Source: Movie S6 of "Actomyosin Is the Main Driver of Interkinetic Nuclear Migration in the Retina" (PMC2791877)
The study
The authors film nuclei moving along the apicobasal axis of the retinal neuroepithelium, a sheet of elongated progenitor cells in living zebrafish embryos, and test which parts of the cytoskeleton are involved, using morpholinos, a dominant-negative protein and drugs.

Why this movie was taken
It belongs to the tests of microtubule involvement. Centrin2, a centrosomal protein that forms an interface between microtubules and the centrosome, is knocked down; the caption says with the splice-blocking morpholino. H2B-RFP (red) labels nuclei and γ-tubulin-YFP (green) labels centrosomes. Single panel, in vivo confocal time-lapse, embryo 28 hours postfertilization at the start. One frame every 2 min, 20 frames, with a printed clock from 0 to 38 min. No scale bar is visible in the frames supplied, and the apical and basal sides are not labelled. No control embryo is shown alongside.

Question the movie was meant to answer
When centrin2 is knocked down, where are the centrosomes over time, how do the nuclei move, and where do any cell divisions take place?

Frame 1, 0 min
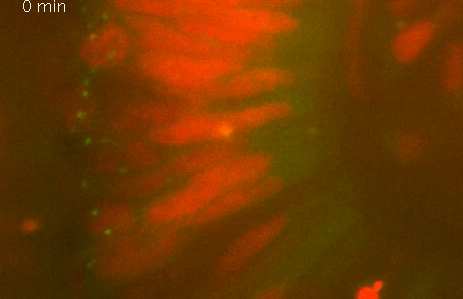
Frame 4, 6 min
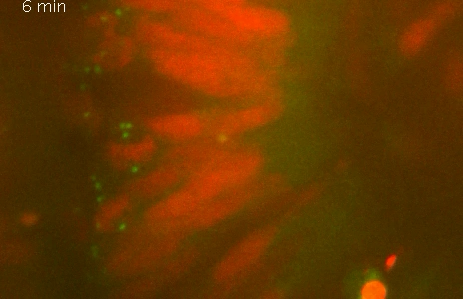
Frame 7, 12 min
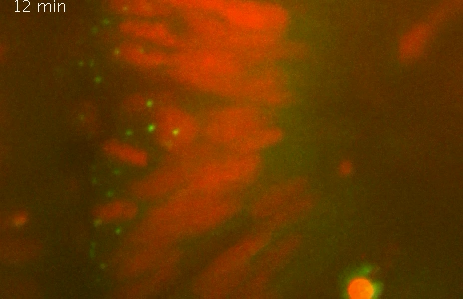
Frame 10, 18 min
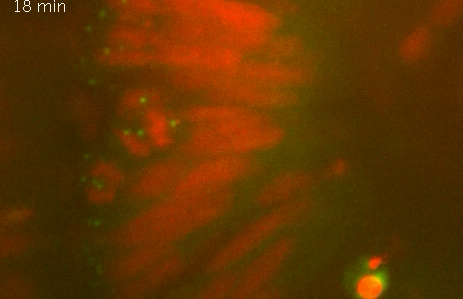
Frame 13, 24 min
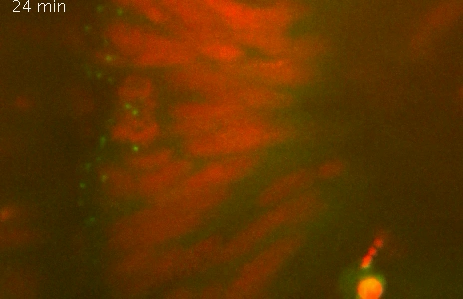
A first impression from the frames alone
The two centrosomes of one progenitor appear to leave for the nucleus one after the other, and the nucleus hardly moves toward them. Seen: a close group of puncta sits apical to a deeper nucleus at 6 min. One punctum shifts basally by 8 min and overlaps the nucleus at 10 min. A second stays near the group until about 10 min and lies just apical to the nucleus at 12 min. The nucleus rounds up at roughly constant depth, and a plate forms between the two puncta by 18 min. Known: centrosomes in neuroepithelia usually sit at the apical endfoot in interphase and can leave it around mitosis. Inference: the centrosomes are released sequentially about 2-4 min apart, possibly because mother and daughter centrioles are anchored differently or because centrin2 loss weakens one tether. If so, nucleus-centrosome meeting can be driven from the centrosome side, which is not what a simple pull toward a fixed apical centrosome predicts. Identities across 2 min gaps are uncertain.

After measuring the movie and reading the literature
One centrosome seems to reach nucleus first
In one zebrafish retinal progenitor about to divide, one centrosome appears to reach the nucleus about 3 minutes before its partner, an order already described in chick neural tube; the dots could not be followed with certainty.

What is missing comes first: the claim needs faster 3D tracking with a cell outline, and these frames cannot supply it. One of three dividing cells at this site can be assessed, and its early centrosome identities are uncertain.

At 6 min three gamma-tubulin puncta lie about 35-40 pixels below the apical row. One is best read as the pole of the neighbouring metaphase cell, which stays put. The best-cost links take a second punctum steadily inward, 47 pixels or about 8 um in 6 min, onto the deeper nucleus. The third advances, pauses at 8-10 min and jumps to the nucleus's apical edge, about 3 min behind. From 12 min two bright poles flank this nucleus and a plate lies between them at 18 min; that part is firm.

Several measurements count against the tidy version. A fourth punctum appears at 10 min without a precursor, alternative links cost only 29-40% more, and the trailing punctum doubles in brightness as it jumps. A change of optical plane cannot be excluded. Both puncta move between 6 and 8 min, so 'staggered arrival' is safer than 'sequential release'.

Nor is the nucleus passive. It moves 16 pixels apically at 4-8 min, holds its depth while the centrosomes come in, then moves apically again as the plate forms. The spindle is apicobasal at 18 min, planar by 20-22 min, and divides near the apical side at about 28 min.

Nothing ties this to centrin2 loss. In control Movie S4, one centrosome shifts 15 pixels while its nucleus shifts 5, with a shallower second spot; the adjacent cell tilts similarly a frame later. Those second spots sit near background and sampling is 4 min, so both cells are only suggestive. One morphant cell in S5 is compatible, but its stagger later closes and tilt would explain it. S3 and S8 cannot test the claim.

The source paper says centrosomes leave the apical side only in mitosis. Fig 4C includes this cell, but its arrows follow the neighbour. The passages and figures I read give no order or delay.

A paper on chick neural tube states the same sequence, crediting Spear and Erickson 2012: one centrosome internalises until it meets the nucleus, and mitosis starts slightly below the surface. I could not open the 2012 paper.

My inference is a probable single zebrafish example of a known process. What drives it, whether centriole age sets the order, and whether the knockdown matters are untested.

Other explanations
1. Mis-linking or entry from another optical plane: the 8 min leader is the upper neighbour's centrosome, and one or both deep poles came from another plane. For: an unexplained punctum at 10 min; the trailer doubles in brightness; alternative link cost 693 vs 500. Against: it needs a bright punctum already on the nucleus with no visible source. About 25%.
2. Knockdown-specific weakened tether. For: the embryo is a morphant. Against: a similar stagger is suggested, not proved, in control S4, and it is described in unperturbed chick cells. No matched gamma-tubulin control exists. About 5%.
3. Mother/daughter anchoring sets the order: no age marker, cannot be tested; could coexist with the best explanation.
4. Tissue drift or nuclear motion alone. Against: drift is small and the neighbouring pole stays within 7 px while the leader moves 47 px. About 3%.
5. Spindle tilt only: the stagger is the pair separating along the apicobasal axis, with no sequential release. Both puncta moving at 6-8 min favours this weaker wording of the best explanation.

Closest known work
Nearest opened: PMC10609122 (read by keyword; vinculin, chick neural tube). It states that in G2 the centrosomes separate, then one of the two moves away from the apical membrane until it reaches the nucleus, which moves the opposite way, citing Spear and Erickson 2012; mitosis starts slightly below the apical pole and culminates at the surface. Same: order, meeting below the surface, apical completion. Left as new: only a possible example in 1 zebrafish retinal morphant cell, with a delay of about 3 min.
Spear and Erickson 2012, PMC3935435 by that reference list: not opened (an id guessed from memory was unavailable).
Strzyz et al. 2015, zebrafish retina: not opened; cited there for nuclear migration independent of initial centrosome position. It may contain this observation.
PMC2791877 (source, opened): centrosomes leave only in mitosis.
PMC3491994 (opened by keyword): cilium asymmetry after division, not departure order. PMC7342018 (opened by keyword): reference-list hits only.

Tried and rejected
Drift and splices: too small or absent. Knockdown-specific effect: not supported, though the control is centrin2-GFP at 4 min with faint second poles. S3: dense EB3 comets, no single pair to follow. S5: pair separates from about 1 to 10 min and both shift inward, top one ahead (x 278 to 257; other about 280 to 268 by 12 min), but the later gap closes (253 and 255 by 18-19 min), the surface is curved and no nucleus is labelled. S8: nuclei only; one nucleus migrates, rounds and divides near the surface. Nucleus thresholds 0.8 and 0.87 merged with neighbours in several frames, so only the 0.93 core was used; frames 1-2 were not used. Seven searches did not return Spear and Erickson.

